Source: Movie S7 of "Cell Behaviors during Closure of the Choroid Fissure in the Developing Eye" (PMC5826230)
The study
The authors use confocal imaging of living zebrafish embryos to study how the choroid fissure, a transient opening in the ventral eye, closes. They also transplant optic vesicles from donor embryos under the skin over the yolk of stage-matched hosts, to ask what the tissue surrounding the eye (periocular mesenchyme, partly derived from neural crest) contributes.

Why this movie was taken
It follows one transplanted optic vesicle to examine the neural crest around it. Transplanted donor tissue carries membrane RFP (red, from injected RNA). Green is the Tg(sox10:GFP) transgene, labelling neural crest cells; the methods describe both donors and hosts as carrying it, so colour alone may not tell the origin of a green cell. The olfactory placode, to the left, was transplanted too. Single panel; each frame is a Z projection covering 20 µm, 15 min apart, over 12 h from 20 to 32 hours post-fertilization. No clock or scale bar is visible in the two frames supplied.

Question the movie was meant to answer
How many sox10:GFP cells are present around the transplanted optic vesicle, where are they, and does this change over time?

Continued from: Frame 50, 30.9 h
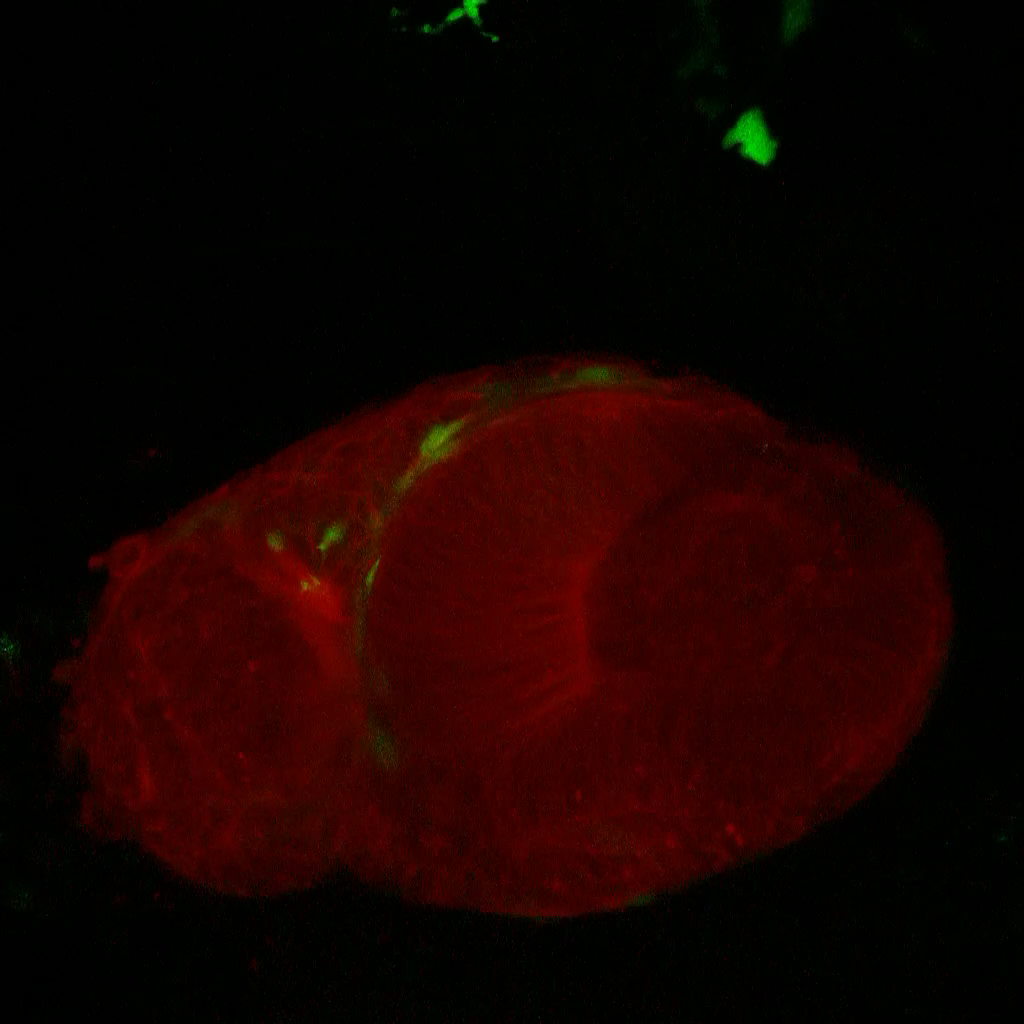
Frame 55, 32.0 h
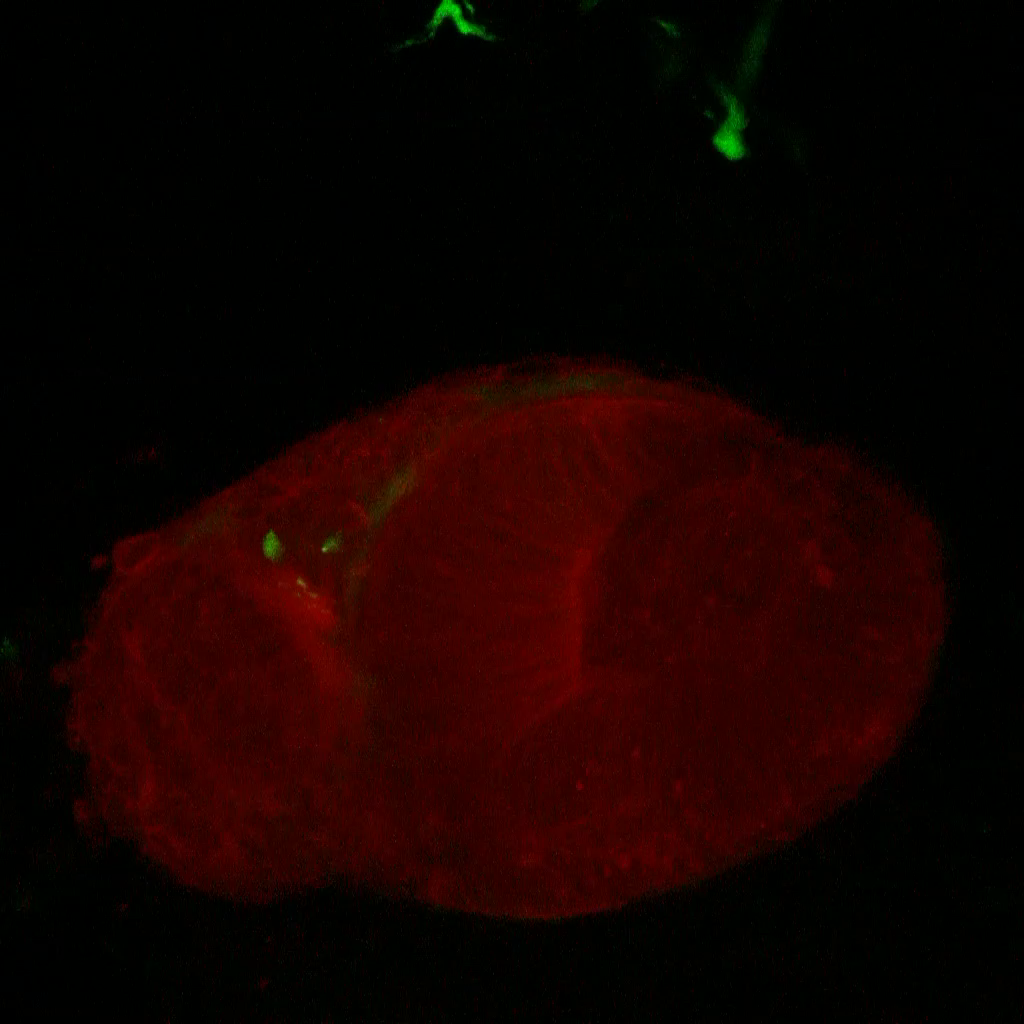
The graft ends the movie with few crest cells, still confined mainly to the cleft and the eye's upper margin. The sox10:GFP cell at the upper end of the cleft first kept a process pointing along the eye, withdrew it and rounded by 31.6 h, then slid back toward the cleft and stretched into a dim streak. This again fits crawling that reverses direction along the eye surface. Beyond it, the cell on the upper margin flattened into a faint band, while the lower-cleft and lower-rim patches faded, probably partly through depth shifts or bleaching.

The two small bodies between eye and placode brightened in turn without travelling, so they may be rising into the projection or increasing GFP; I see no division.

The nearest host crest cell narrowed from an angular body but hardly advanced. Over 12 hours, crest cells rearranged without a sustained gain, and no host cell visibly crossed to the graft. The eye stays radial and curved around its inner face, with no identifiable fissure.

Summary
The transplanted optic vesicle kept its epithelial organisation for 12 hours with few neural crest cells beside it. Membrane RFP shows radially arranged neuroepithelium; a curved inner face emerged from about 22 h and sharpened until about 26 h, and a rounded, probably lens-like outline inside it was clear by about 27 h. At 20.0 h, sox10:GFP cells formed a strand between eye and placode, with a cluster at the upper margin and flattened cells on the far rim. The strand became a branching network, and by 26.2 h rounded bodies extended from the cleft onto the upper margin. The cells probably crawl along matrix between epithelia. One cell in the cleft became strongly GFP-positive near 27.1 h, climbed, then reversed past a dimmer neighbour and faded by 30.9 h. Intensely GFP-positive cells, probably host crest, entered the surroundings from about 24.4 h and sent out processes, but none visibly reached the graft. By 32.0 h, GFP was faint along the cleft and upper margin, brightest in two small bodies between eye and placode, and absent from the lower rim. No division was clear and no choroid fissure was identifiable.

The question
The movie answers this partly. Few sox10:GFP cells surround the graft: about fifteen to twenty patches, including those in and over the placode, can be separated at 26.2 h, and only four to nine at 32.0 h; patches need not be whole cells. They lie mainly in the eye-placode cleft and along the adjacent upper margin, with sparse cells on the lower and far rim. GFP-positive area nearly doubled by 22.0 h, mostly through spreading, then fell to about a quarter of its starting value, while signal along the upper margin grew until about 27 h. Positions clearly change, but number shows no sustained gain. The final decline is uncertain because cells leave the 20 µm projection and both signals dim. The movie settles neither the cells' origin nor, without an untransplanted eye, how depleted they are.

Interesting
First, the eye's inner face sharpened between about 22 and 26 h and a lens-like outline followed, despite sparse crest. Some cup shaping may therefore need little continuing crest contact. In zebrafish mutants lacking nearly all crest, the cup still forms but invaginates less and its fissure opens too widely [PMC7044464], and a depth shift could reveal the same face here. Full-depth imaging with laminin and lens markers, plus crest-depleted grafts, would test this.

Second, host crest gathered nearby and extended processes without advancing onto the graft. Grafts are not generally closed to host crest: in the companion Movie S8, a bright host cell reaches a similar graft and settles on its surface. Distance, chance or local cues may differ here; I cannot choose. Photoconverting host crest and tracking it past 32 h in several grafts would help.

Third, isolated GFP-positive cells appeared inside the placode. One brightened almost in place from about 20.9 h, others appeared at 23.1–24.7 h, and all had faded by about 27.6 h. They could be entering crest, placodal cells switching on sox10, or cells changing depth; in-place brightening argues against entry for the first. Other work disagrees: one study traces sox10:GFP olfactory neurons to crest that enters the epithelium [PMC3601810], another to preplacodal ectoderm [PMC5749950]. Host-only and donor-only transgenic grafts, with olfactory markers, would help.

